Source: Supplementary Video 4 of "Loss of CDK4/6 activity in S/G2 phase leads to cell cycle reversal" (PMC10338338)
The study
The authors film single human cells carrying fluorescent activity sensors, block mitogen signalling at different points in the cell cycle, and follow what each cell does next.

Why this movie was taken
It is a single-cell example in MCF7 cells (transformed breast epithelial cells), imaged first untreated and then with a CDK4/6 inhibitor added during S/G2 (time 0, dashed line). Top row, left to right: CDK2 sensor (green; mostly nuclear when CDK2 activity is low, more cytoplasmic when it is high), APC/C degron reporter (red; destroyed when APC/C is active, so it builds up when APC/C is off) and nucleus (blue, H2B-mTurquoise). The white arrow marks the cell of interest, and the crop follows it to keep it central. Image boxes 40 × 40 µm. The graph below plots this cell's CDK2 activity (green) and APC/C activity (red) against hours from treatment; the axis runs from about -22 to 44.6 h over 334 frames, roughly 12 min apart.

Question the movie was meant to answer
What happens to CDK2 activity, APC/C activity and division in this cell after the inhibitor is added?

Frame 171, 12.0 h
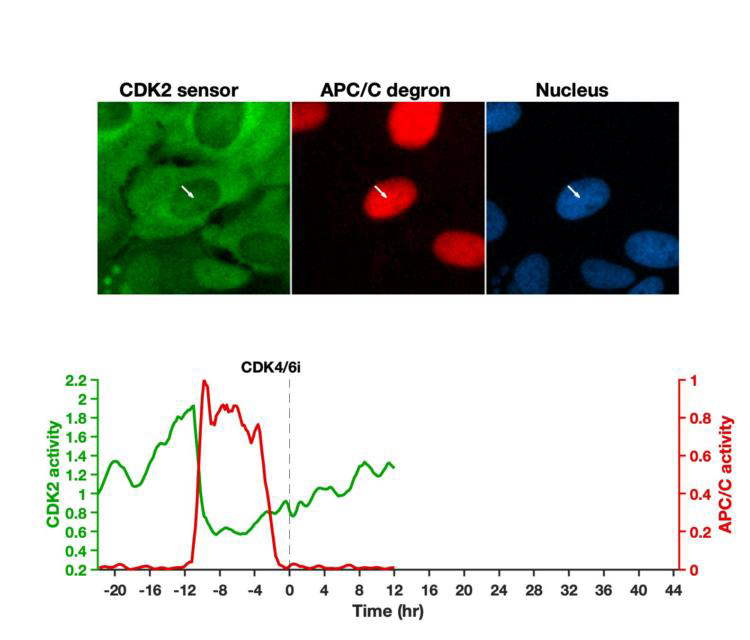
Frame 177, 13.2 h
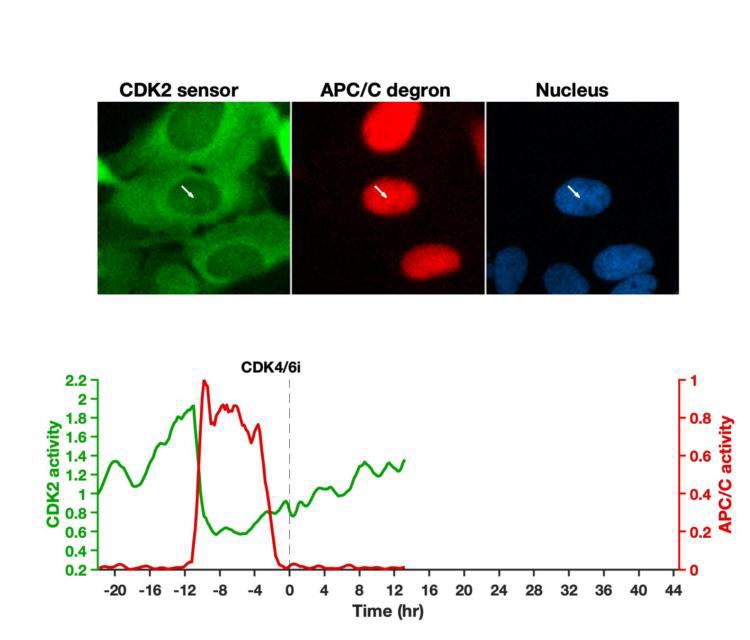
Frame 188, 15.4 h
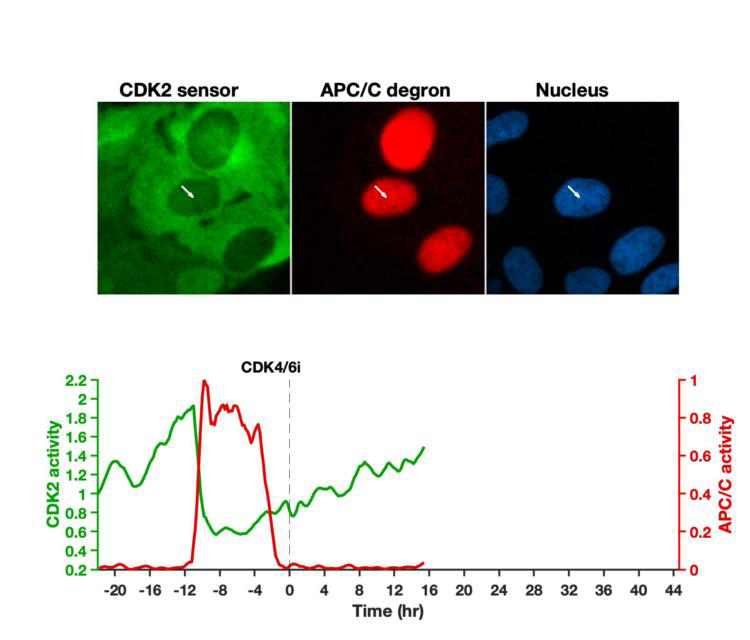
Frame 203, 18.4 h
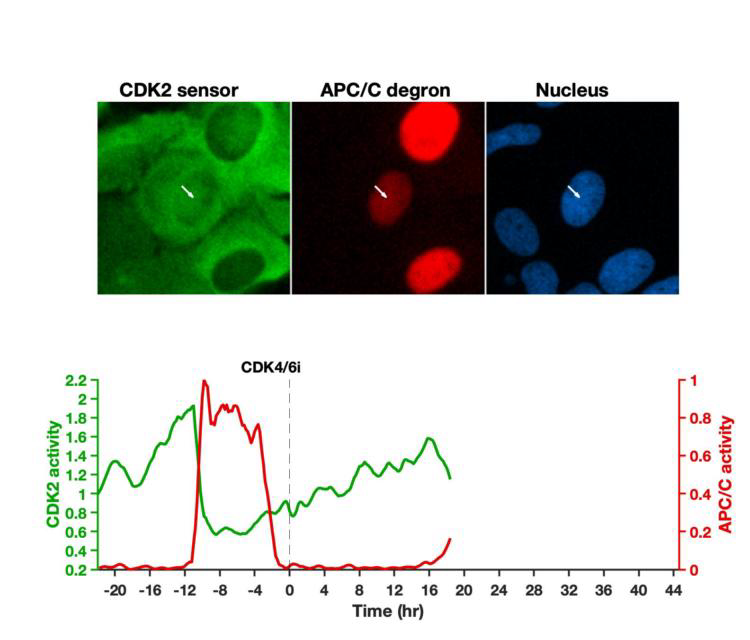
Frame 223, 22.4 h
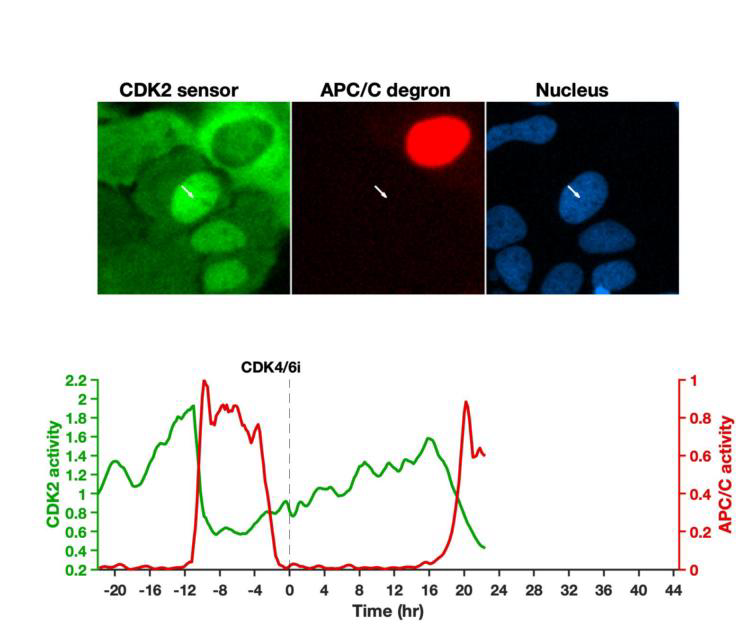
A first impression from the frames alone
Matched sisters reach opposite fates, diverging only after about 14 h in drug. The sisters share birth and drug exposure and inactivate APC/C at nearly the same time. They exclude the CDK2 sensor about equally until about 14 h. The sister's nucleus then becomes much darker in sensor and it divides at 20.0-20.8 h, while the marked cell loses its degron by 19.8 h. Inference: a small difference in cyclin A, p21, Rb state or replication progress is amplified late by a bistable switch, instead of fate being fixed at drug addition.

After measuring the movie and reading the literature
Sister cells part ways late under drug
In one pair of sister breast cancer cells given the same CDK4/6 inhibitor, both looked alike from about 3 to 14 hours, then one divided and the other quit the cell cycle without dividing, an outcome that the paper's race between division and exit already leads one to expect.

What is missing comes first: the cause of the split is untested. It would need many sister pairs and cyclin A2, p21, phospho-Rb and DNA readouts, which these movies cannot give. What follows rests on one certain pair.

The marked MCF7 cell was born at about -9.8 h with a sister that stays in view. I tracked both from telophase to the sister's own mitosis. My sensor ratio for the marked cell follows the authors' plotted curve (r = 0.98), so the same measurement can be applied to the unplotted sister.

The fates differ as described. The sister has condensed chromosomes at 20.2 h in drug and two daughters by 20.8 h. The marked cell never enters mitosis; its APC/C reporter falls from about 15.8 h and is half gone at 18.4 h. Both had switched APC/C off within about 0.25 h of each other, some 2.5 h before drug.

The timing holds too. From 3 to 14 h the log difference between their sensor ratios averages zero (SD 0.09); it leaves that range at 14.6-14.8 h. The sister's nuclear signal alone drops by a third while the marked cell's does not.

Several results go against the reader's inference. Before drug the sister's ratio was higher (0.73 against 0.50 at -7 to -5 h), with a smaller gap in nuclear intensity alone; the reader named this as a refutation. It closes by about 3 h, so its bearing is unclear. The split also begins as a rise in the cell heading for mitosis, while the marked cell is itself still rising, so it does not date the marked cell's decision. In Video 5 (U2OS) a probable sister pair also ends in opposite fates, but that sister was ahead from -2 h, was often cut by the image edge, and was out of view for about 2.2 h before the division. Late divergence therefore repeats in 0 of 1 measurable pair.

The source paper offers a simpler account: a race between mitosis and exit, with MCF7 means of 19.3 and 23.8 h and wide spreads, and an exit frequency of about 15% at 2-3 h into S phase (by eye). Its Fig. 2 shows dividing and exiting MCF-10A cells overlapping before they separate, and simulated near ties. Fig. 1 shows the two fates, without such sisters. Opposite fates in near-tied sisters are expected under this model. In the DMSO movie both plotted sisters divide. A related breast cancer study ties G2 exit or mitosis to p21 after genotoxic drugs.

The observation is sound; a bistable switch is possible but not shown.

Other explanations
1. Fate biased before drug (sister ahead). For: higher sister C/N from -7 to 0 h and degron onset about 0.25 h earlier; in Video 5 the probable sister is ahead from -2 h through 16 h, e.g. 1.06 vs 0.82 at -2 to 0 h and 1.16 vs 0.87 at 4-6 h. Against: in MCF7 the lead vanishes by 3 h; pre-drug rings touch neighbouring cytoplasm; the Video 5 sister's ring is cut by the image edge and its degron is no earlier. A head start would also help win the race, so this can be part of the best explanation; about 30% that it contributed.
2. Late bistable amplification (first reader). For: separation within about 1 h after 11 h of equality. Against: the pre-drug difference; the abrupt part is in the cell heading for mitosis, where kinase activity normally rises (established knowledge); 0 of 1 other measurable pair diverged late. About 10%.
3. Trouble in the marked cell, such as replication stress with p21. No readout; about 10%.
4. Artefact (wrong sister, ring contamination, display change). Tracking is unbroken, nuclear intensity alone steps, and the marked trace matches the plot. Under 3%.

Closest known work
PMC10338338 (source; opened, passages and figures): nearest. Same cells, drug, sensors and two fates, with a race that explains mixed fates in a population. New here: one matched sister pair with opposite fates and the time its sensor traces separate.
PMC12871375 (opened, passages): in breast cancer cells including MCF7, cells that raise p21 exit from G2 and those that do not enter mitosis. Same fork; trigger is genotoxic drug, and the passages found make no sister comparison.
PMC10359942 (opened; keyword search for sister, asymmetric and same fate gave no match; otherwise abstract only): daughter proliferation or quiescence set by mother's p21 after glucose loss; next G1, not S/G2.
PMC11236703 (abstract only): E2F/CDK2 variation before commitment, earlier phase.
Five searches found no paper on sister discordance in S/G2 exit under CDK4/6i; this is a limited search.

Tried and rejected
First segmentation failed because panel borders were included; redone. Wrong sister: rejected by unbroken tracking. Ring contamination: nuclear intensity alone shows the step. Jump at drug addition: present in both cells. Faster degron build-up in the marked cell (1.12 times): not used as a fate sign, since it may be reporter level. Late divergence as a repeated pattern: measured in Video 5 and not found. Video 3 sister: lost before drug.

